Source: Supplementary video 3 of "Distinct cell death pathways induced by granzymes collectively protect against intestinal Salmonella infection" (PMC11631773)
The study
The authors ask what granzymes A and B, proteases of cytotoxic cells, do in mouse intestinal intraepithelial T lymphocytes (IEL), cells that live between the epithelial cells of the gut, during Salmonella infection. They use mice lacking one or both granzymes.

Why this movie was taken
Granzymes can cleave extracellular matrix, so the authors checked IEL behaviour in uninfected co-culture. CD8α+ IEL from GzmA/B double-knockout mice, co-housed with wild-type mice, were labelled with the dye CFSE (green) and mixed with wild-type mouse small-intestinal enteroids (3D epithelial organoids), about 500 IEL per enteroid, with IL-15 and IL-2. Live confocal imaging (20X) began 48 h later. Single panel: green over a grey image of the culture. The paper does not say whether all green signal is IEL. Stated timing: a frame every 2.5 min for 90 min; no clock is printed. Scale bar labelled 5, unit not printed. A companion movie shows wild-type IEL.

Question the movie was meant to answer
Do IEL lacking both granzymes move within the enteroid epithelium, and how does their movement compare with that of wild-type IEL?

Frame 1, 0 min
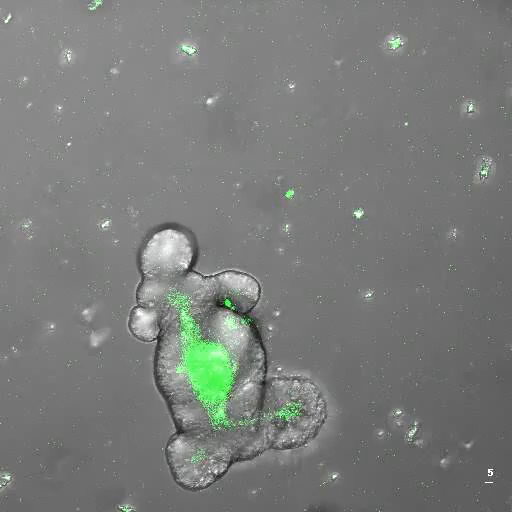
The enteroid is a closed sheet of small-intestinal epithelium, with crypt-like buds around a central body, apical surface facing an enclosed lumen and basal surface facing the surrounding matrix. Intraepithelial T lymphocytes normally live on the basal side of this sheet, squeezing between neighbouring epithelial cells and patrolling them; IL-15, which the epithelium presents in vivo and is added here with IL-2, keeps them alive and active [PMC8277781]. These CD8α+ IEL lack granzymes A and B, so the movie asks whether they can still move in the epithelium without these two proteases, which may loosen matrix for a migrating cell; other proteases could remain.

After 48 h of co-culture the epithelium looks intact, with a smooth, continuous outer border and several rounded buds. The strongest signal fills the central cavity and runs into the buds, tracing the lumen rather than single lymphocytes; it is probably shed, dying cells and autofluorescent or dye-stained contents, though IEL could be hidden within it. Better IEL candidates are the compact, CFSE-bright body in the cleft beneath the upper bud and fainter patches beside it, although one plane cannot show whether they lie within or against the epithelium. Out in the matrix, only one body looks like a uniformly labelled lymphocyte; the few others with signal are refractile and patchily labelled, probably dead cells or debris. Motility cannot be judged yet.

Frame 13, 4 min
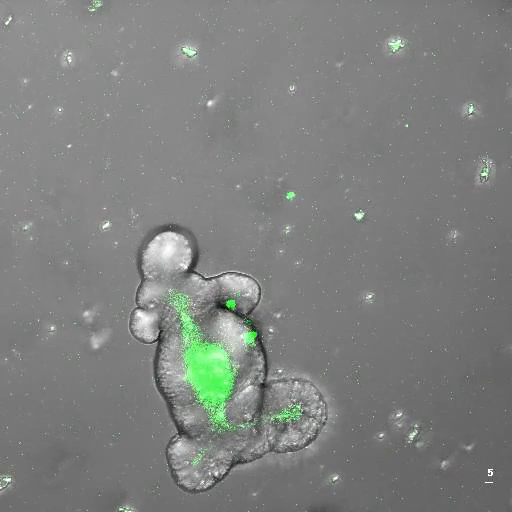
The double-knockout IEL are motile: at least one labelled cell crawls along the epithelial flank just below the upper bud. The faint patches there at the start give way to one compact, CFSE-bright cell by 2 min, probably because a lymphocyte moved into the focal plane, though which patch it came from is unclear. By 4 min this cell has advanced about one cell diameter down the flank, away from the bud, leaving a weak signal behind that could be a trailing part or a second, out-of-focus cell. The IEL in the cleft rounds up from an elongated shape and shifts a little toward the bud tip, then partly back, as if probing locally.

The lumen signal and the matrix bodies hold their places apart from a slight drift of the whole field, so this is active, probably actin-driven crawling. It evidently does not need granzymes A or B, although whether the cells lie between epithelial cells or on their basal surface remains unresolved.

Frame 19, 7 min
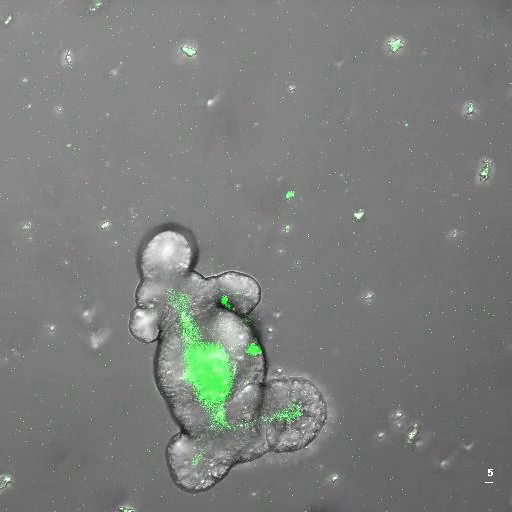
The flank IEL keeps crawling in the same direction, advancing about another cell diameter down the enteroid wall, away from the upper bud. If the scale bar is in micrometres, which fits a lymphocyte-sized cell, that is roughly 3 µm/min, so this granzyme A/B-deficient cell is moving persistently rather than jittering. It now lies flattened across the wall, just inside the basal outline, as might happen if it were squeezing between neighbouring epithelial cells, though a single plane cannot prove that.

The weak signal near the cleft stays behind as the gap widens, so it is more likely a separate, out-of-focus cell than this IEL's trailing part. The IEL in the cleft changes from rounded to elongated and two-lobed, with its brighter lobe shifted toward the base of the bud and a thinner part behind. This probably reflects repolarization and squeezing through a tight space. The matrix bodies remain essentially in place, so the movement belongs to these cells.

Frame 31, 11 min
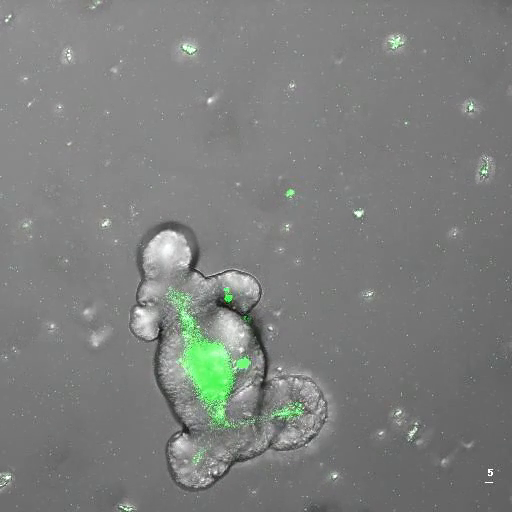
The flank IEL turns from travelling along the epithelial wall to moving inward across it, toward the lumen. By 9 min it is stretched obliquely with its narrow front pointing at the lumen. By 11 min its body has caught up and rounded, about a cell diameter from the basal outline, with a short process reaching the edge of the luminal signal. This extend-then-contract cycle fits amoeboid squeezing, probably between epithelial cells, as IEL do in vivo. It strengthens the case for an intraepithelial position, although crawling over the enteroid surface just out of plane is still possible. Its speed stays near 2–3 µm/min if the bar is in micrometres, so loss of granzymes A and B has not stopped it turning or deforming.

The cleft IEL first compacts near the cleft edge, then shifts back into the bud's profile, with a small lobe directed toward the bud interior, reversing rather than migrating persistently. The weak patch nearby stays put, supporting a separate cell.

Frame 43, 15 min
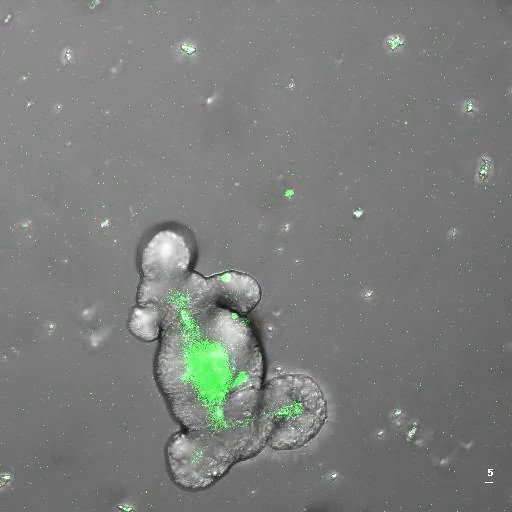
The double-knockout IEL now move both along and across the epithelium. The flank IEL does not enter the lumen: it presses against the edge of the luminal signal by 13 min, then turns and by 15 min has slid about one cell diameter along that edge, elongating obliquely. It may be patrolling near the apical ends of the epithelial cells, where tight junctions would resist passage, although a position above or below this plane remains possible.

The cleft IEL disappears from its old place by 13 min while a labelled cell appears just inside the bud's opposite wall, where it stays. This is probably the same cell, since its small lobe had pointed that way; the jump would be roughly 5 µm/min if the bar is in micrometres. That revises my view of it as merely probing locally.

A small bright body appears beside the weak patch by 15 min, either a lymphocyte entering focus or an extension of the patch's cell. Losing both granzymes evidently does not prevent rapid repositioning, but comparison with wild-type speed needs the companion movie.

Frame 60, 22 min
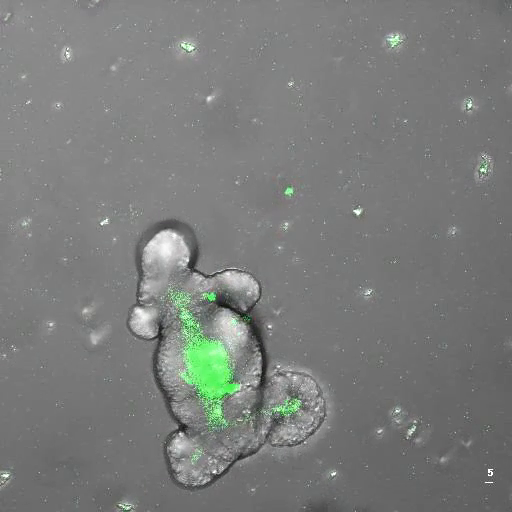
The double-knockout IEL patrol quickly and change direction often. The bud IEL leaves the outer bud wall, recrosses the bud to the inner end of the cleft by 21 min, then turns along the bud's neck toward the central body by 22 min. Its path of about four cell diameters averages about 4 µm/min if the bar is in micrometres. It stays compact throughout, so it may be following the curved epithelial wall above or below this plane, or crossing the bud lumen.

The flank IEL merges with the edge of the luminal signal at 18 min and is indistinguishable at 21 min. By 22 min an elongated labelled body, probably the same cell, projects from that edge toward the epithelium. My statement that it stayed out of the lumen was too firm: it may have dipped in briefly or passed over it.

The small body beside the weak patch gives way to a diffuse signal deeper in the central body, probably a third IEL leaving focus. The patch itself remains, supporting separate cells.

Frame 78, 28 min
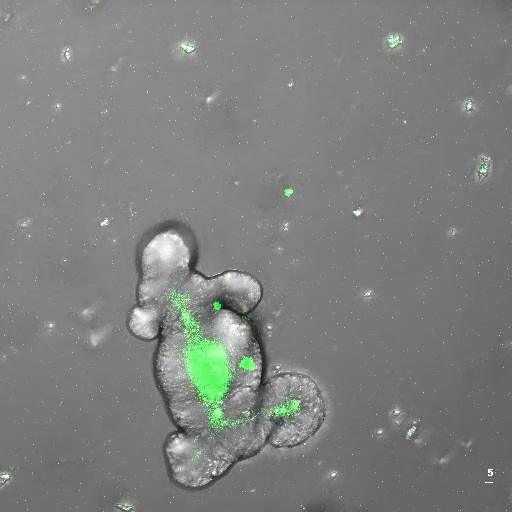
The flank IEL leaves the luminal edge and heads back into the epithelial wall, so reaching the apical side was reversible. The projection seen at 22 min becomes an irregular, lobed body by 24 min, rounds up by 26 min, and by 28 min sits about mid-wall, clear of the luminal signal. This supports my reading of it as one intact lymphocyte rather than luminal debris. Its shape changes fit amoeboid squeezing past epithelial cells, at about 3 µm/min if the bar is in micrometres.

The bud IEL edges toward the central body by 24 min, then rounds up, reverses and reaches the cleft's inner end by 28 min, at or near the basal surface. Its turn along the neck was therefore a short excursion, probably part of local patrolling.

A small labelled projection on the opposite luminal edge vanishes by 26 min, as does the deep diffuse signal by 24 min; either could be an IEL leaving focus. Without granzymes A and B, these cells still reverse and revisit sites.

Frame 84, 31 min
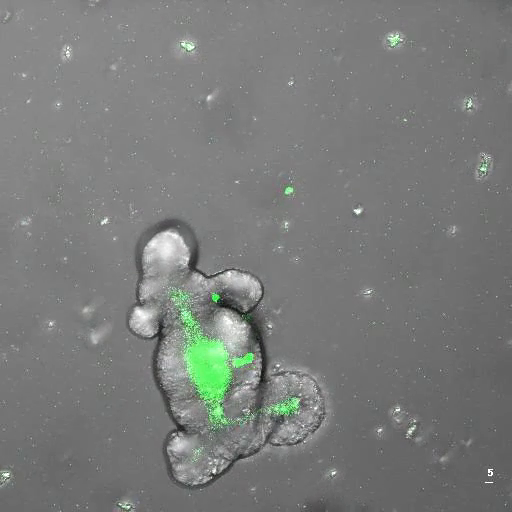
The flank IEL stretches across the epithelial wall instead of continuing toward its basal side. Its centre barely moves between 29 and 31 min, but the rounded body becomes a rod about 13 µm long if the bar is in micrometres, with its inner end almost touching the luminal signal and a slightly bent outer end nearing the basal outline. The rod lies roughly along the apical–basal axis of the epithelial cells, as expected for a lymphocyte squeezed between their lateral membranes. This is the best support so far for an intraepithelial position, though one plane cannot exclude a cell lying over the enteroid. Which end is leading is unclear.

The bud IEL leaves the cleft's inner end and moves about 4 µm, less than a cell diameter, into the tissue at the bud's neck, staying compact. Neither cell changes between 28 and 29 min, probably because the frame is repeated, so speeds over such short steps are unreliable. The weak patch stays put.

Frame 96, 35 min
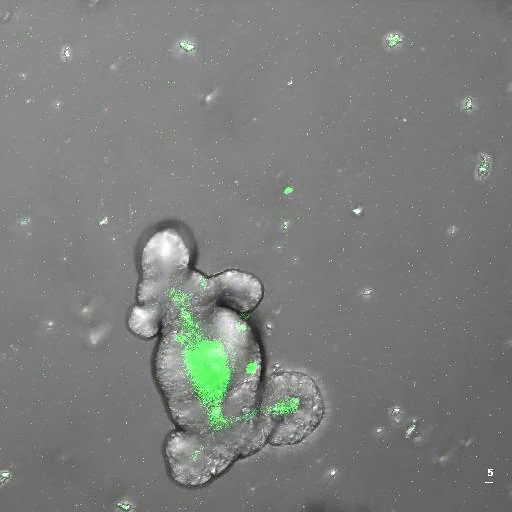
The double-knockout IEL continue to travel between the inner and outer sides of the epithelium. The flank IEL retracts its rod into a round body at mid-wall by 33 min, then moves about 5–6 µm outward and away from the upper bud (taking the bar as micrometres), ending beside the basal outline at 35 min. Its path therefore favours the outer end, although rounding up first suggests the cell repolarized rather than simply pulling itself forward.

The bud IEL crosses the neck from the cleft side to the notch on the opposite side, about 13 µm in two steps, and dims as it arrives, probably by leaving focus. A small CFSE-bright body appears below the weak patch at 33 min and is fainter and farther inward at 35 min; the patch persists, again supporting separate cells. A lobe on the opposite luminal edge becomes a faint, separate body slightly nearer the upper bud, possibly the IEL suspected there earlier. Several granzyme-deficient cells thus appear motile, not just one.

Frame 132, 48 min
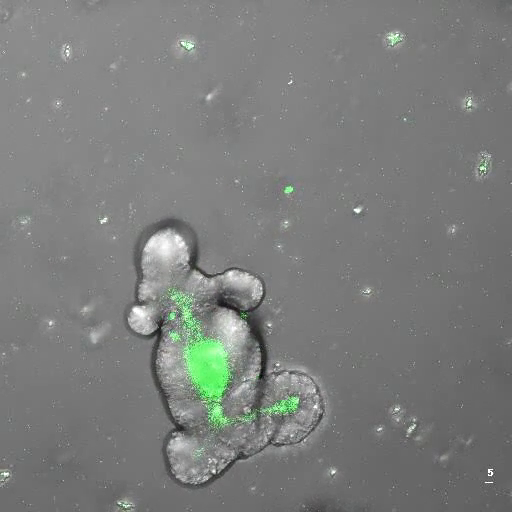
The double-knockout IEL range widely, and one may have crossed the whole enteroid, though with a gap in its track. The small cell that left the weak patch keeps moving inward, sharpens, and by 42 min elongates toward the narrow luminal channel. At 44 min no separate cell can be told from the channel's own patchy signal. A labelled cell then appears at the basal notch beside the small side bud at 46 min and moves slightly inward by 48 min. If this is one cell, it covered a little over 50 µm at about 5 µm/min (taking the bar as micrometres) and must have averaged about 6 µm/min across the gap, faster than the cells followed without a break; a second IEL entering focus at the notch is an equal possibility. A crossing cell could have passed through the lumen or along epithelium above or below this plane.

The flank IEL reaches the basal outline at 37 min, doubles back toward the upper bud, dips inward, then moves outward at 44 min and fades by 46–48 min, probably leaving focus. The bud IEL reaches the notch's basal edge and disappears after 37 min. Meanwhile the cell beside the opposite luminal edge barely moves from 37 min, at under 1 µm/min, so wandering and pausing IEL coexist without granzymes A and B.

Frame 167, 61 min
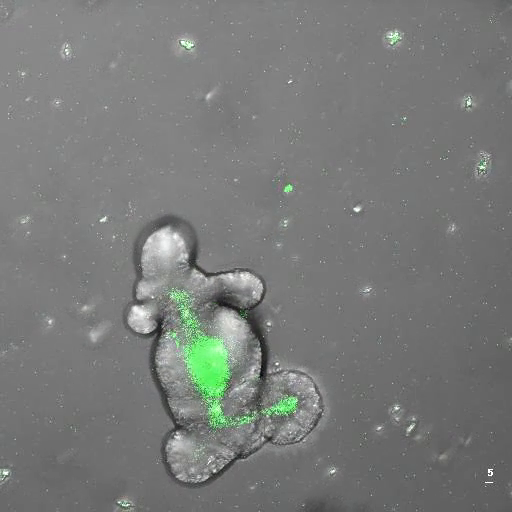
A double-knockout IEL probably travels back across the enteroid, opposite in direction to the crossing I suggested earlier. The cell by the small side bud first backs out to the basal notch at 51 min, then turns inward and stretches by 53 min. A compact CFSE-bright body overlies the narrow luminal channel by 55–57 min, one lies between channel and cleft at about 58 min and another at the cleft's inner end by 59–61 min; it then vanishes, probably by leaving focus. If this is one cell, it covered about 33 µm at roughly 5 µm/min taking the bar as micrometres, at about 6 µm/min from notch to channel and beyond, then slowing to about 2–3 µm/min near the cleft. The evenly spaced positions favour a single cell, which may have crossed the lumen or followed epithelium above or below this plane; different IEL entering focus in turn remain possible.

The pausing IEL keeps its place beside the luminal edge but becomes a thin, dim, uneven streak by 61 min, so it may be stretching or leaving the plane. The weak cleft patch again stays put. The thin luminal signal leading into the large lower side bud, patchy before, becomes almost continuous, from a widening lumen, added contents or a focus shift. Granzymes A and B thus seem dispensable for reversals.

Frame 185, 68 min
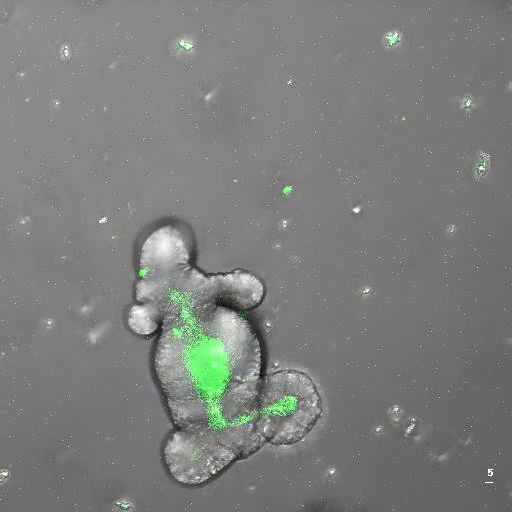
The pausing double-knockout IEL gathers back into a compact body beside the luminal edge. Its thin streak gives way to a loose, patchy signal by 63 min, then to a denser, brighter, irregular cell about 7 µm across by 68 min (taking the bar as micrometres), with its centre shifted only a few micrometres. Its return in the same place suggests that the cell never left the site, though this does not prove it alive. A stretched cell contracting its cortex would look like this, perhaps while wedged between epithelial cells near their apical ends, but a cell tilting back into the focal plane would too.

A second compact, CFSE-bright cell appears between 66 and 68 min at the basal outline of the largest, topmost bud, just above the small side bud. No track leads to it, so it probably entered focus. It could be the IEL lost near the cleft or another one. The previously mobile flank cell is still not identifiable, and the weak cleft patch stays put. Without granzymes A and B, prolonged local residence and shape change continue.

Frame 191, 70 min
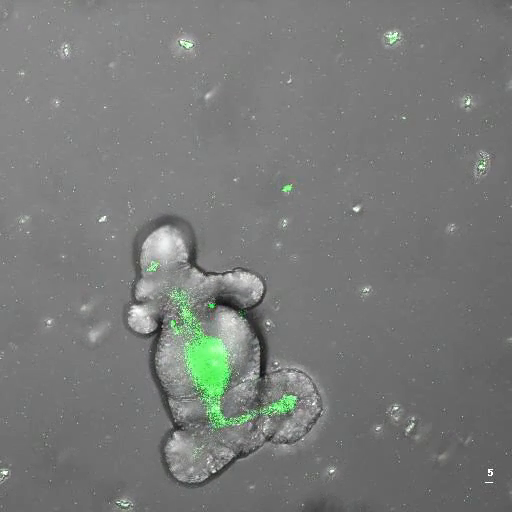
The double-knockout IEL are active at three separate sites, so motility without granzymes A and B is not the behaviour of one unusual cell. The IEL in the topmost bud leaves the basal outline and moves about 7 µm inward and toward the bud tip (taking the bar as micrometres), roughly 3 µm/min. It stretches along this path, as expected for a lymphocyte entering between epithelial cells, although it could be crawling over the bud.

The pausing IEL beside the luminal edge changes from compact to two-lobed. Its brighter lobe extends about 5 µm toward the base of the small side bud, while a weaker part stays near its old place, probably a new front and trailing rear as it repolarizes.

A small, CFSE-bright body reappears at the cleft's inner end, probably entering focus. If it is the IEL lost there at 61 min, the topmost-bud cell is a different one, which weakens my suggested link. The weak patch stays put.

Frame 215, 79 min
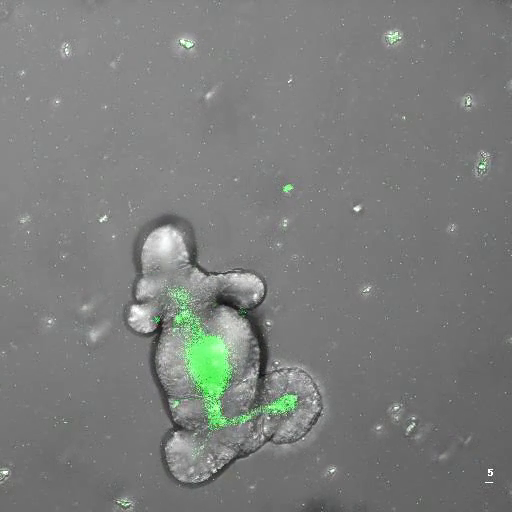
The double-knockout IEL keep reversing, and one now probes a part of the epithelium where none had been followed: the lower flank of the central body, opposite the earlier flank cell. It appears there as a small CFSE-bright spot at 73 min, then becomes a rod about 9 µm long (taking the bar as micrometres) lying across the wall by 75 min. It edges toward the lumen by 77 min, then backs out about 8 µm, ending shorter and near the basal outline at 79 min. Such rapid in-and-out movement fits squeezing between epithelial cells, though one plane cannot prove it.

The topmost-bud IEL rounds up, shifts back toward the basal outline by 73 min and is gone by 75 min, so its inward move was brief. The pausing IEL loosens, then probably moves onto the narrow luminal channel, where a denser patch appears by 77 min. The body at the cleft's inner end disappears by 73 min, and another appears at the small side bud's notch at 79 min; no visible track links them. The weak patch stays put.

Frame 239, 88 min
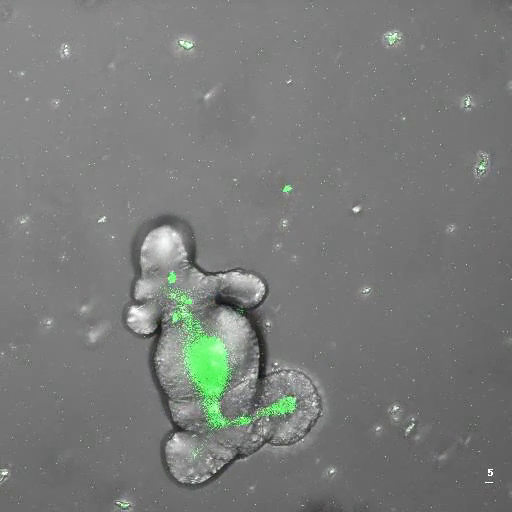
At least two double-knockout IEL patrol separate circuits at once. The IEL at the small side bud's notch slides along the notch by 82 min, then turns inward to the upper end of the luminal signal and on into the neck of the topmost bud. It covers about 30 µm at 3–4 µm/min (taking the bar as micrometres). At 86 min it stretches with a narrow end toward the bud tip, and by 88 min it is compact again and slightly farther on, as in amoeboid extension and contraction.

A second IEL appears at the cleft's inner end at 82 min and probably shuttles about 12 µm onto the narrow luminal channel, back to the cleft, and again to the channel by 88 min. Because notch and cleft are occupied simultaneously, two cells could also account for the crossings of the whole enteroid I suggested earlier, although this does not rule them out.

The pausing IEL probably remains as a dense spot on the channel's edge, while the lower-flank IEL disappears by 82 min, perhaps leaving focus. Granzymes A and B are evidently not required for sustained movement, though any speed difference needs the wild-type movie.

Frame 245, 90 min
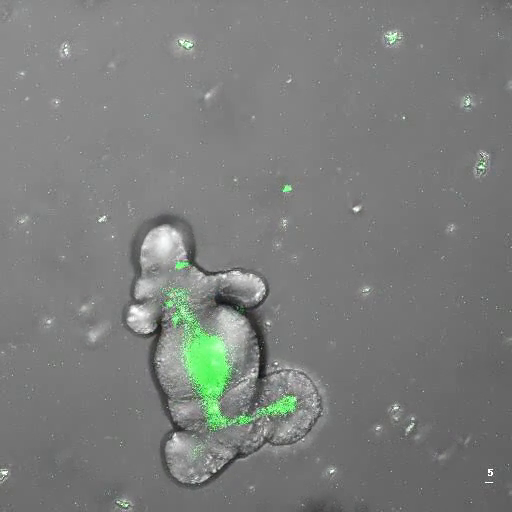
The double-knockout IEL in the topmost bud ends the movie by crossing from the inner neck of the bud to its basal side. It moves about 10 µm in this step, roughly 4 µm/min (taking the bar as micrometres), and changes from compact to a flattened wedge lying across the wall, its outer end at the basal outline facing the upper bud. That shape fits squeezing between epithelial cells, though one plane cannot exclude a cell over the bud.

The second IEL leaves its place on the narrow luminal channel, and a dense spot appears about 11 µm away on the side facing the small side bud. It probably crossed the channel, or passed above or below it. The pausing IEL remains nearby but looks looser; the weak patch stays put.

Over 90 min, these IEL crawl, reverse and revisit sites without granzymes A and B, while the epithelium's outline stays intact. Whether they differ from wild-type cells requires the companion movie.

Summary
CD8α+ IEL lacking granzymes A and B patrol an enteroid whose epithelial outline stays continuous for 90 min, although the upper bud gradually leans or shifts focus by about 6 µm. They probably crawl by amoeboid, actin-driven squeezing, with IL-15 and IL-2 supporting survival and activity. From 2 to 11 min, one IEL travels down the central body's flank and turns inward. It reaches the luminal edge by 13 min, returns to mid-wall by 28 min, stretches across the wall at 31 min and reaches the basal side at 35–37 min. Another IEL moves around the upper bud and cleft until about 37 min. Later, labelled cells appear and vanish around the cleft, side-bud notch, lower flank and topmost bud. One lingers beside the luminal edge from about 37 min at about 0.4 µm/min, changing shape, while another moves through the topmost bud at 82–90 min. Wandering cells typically step at about 3 µm/min and reach about 5.5, if the bar is in micrometres. These speeds spread the movie's 42 images over 90 min; at the stated 2.5 min interval they would be about 12% lower. Links across gaps are uncertain: the crossing at 53–61 min has intermediate positions, that at 42–46 min has a gap, and neither is proven. The strong luminal signal is probably mostly shed material and dye, since wild-type co-cultures show it too.

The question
The movie answers this partly. It clearly shows that labelled cells, very probably double-knockout IEL, move on or within the enteroid wall without their own granzymes A and B. The best evidence is the flank IEL at 2–15 and 22–37 min, supported by the lower-flank cell at 73–79 min and the topmost-bud cell at 82–90 min. The rod across the wall at 31 min favours a position between epithelial cells, but a single plane without a membrane marker cannot exclude crawling over the surface. The companion movie allows a rough comparison: wild-type IEL also wander, typically at 2–4 µm/min and up to about 5, and one travels and then stays at the luminal edge from about 17 min to the end. No difference in speed or style is obvious, but a handful of cells in one enteroid each cannot establish equality. Nor does the movie show how the cells first entered. That matters because granzyme B-deficient cytotoxic T cells were reported to fail at crossing vessel basement membrane [PMC8946077].

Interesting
1. Labelled bodies in the matrix stay put while IEL at the enteroid move. They do so around wild-type co-cultures too, so granzyme loss is probably not the reason. In another co-culture, wild-type IEL moved as fast outside organoids as inside [PMC8152227], so these outside bodies may simply be dead, or need epithelial contact. A viability dye would separate these.

2. IEL repeatedly approach the luminal edge and turn back, most clearly at 13–28 min, while another lingers there. In rodents, IEL mostly follow the basement membrane and enter the space between epithelial cells only transiently [PMC8941121], which fits. Tight junctions could act as a barrier, or local epithelial cues could hold cells; a wild-type cell lingers similarly, so holding does not depend on granzyme loss. I am moderately sure of the behaviour and unsure of its depth. Time-lapse z-stacks with membrane and ZO-1 reporters would test this, as would CD103 blockade, since IEL without CD103 crawl more slowly in organoids [PMC8152227].

3. The luminal signal leading into the large lower side bud is broken at 0 min but an almost continuous band by 60–90 min. The signal in this strand roughly triples from 22 min, and the bright patch in the bud doubles in area, while the central lumen stays constant, so general brightening is not the cause. A narrow lumen may be opening or filling with shed contents, though a local focus shift is equally plausible. Volumetric imaging with an apical marker and injected dextran, with and without IEL, would test it.

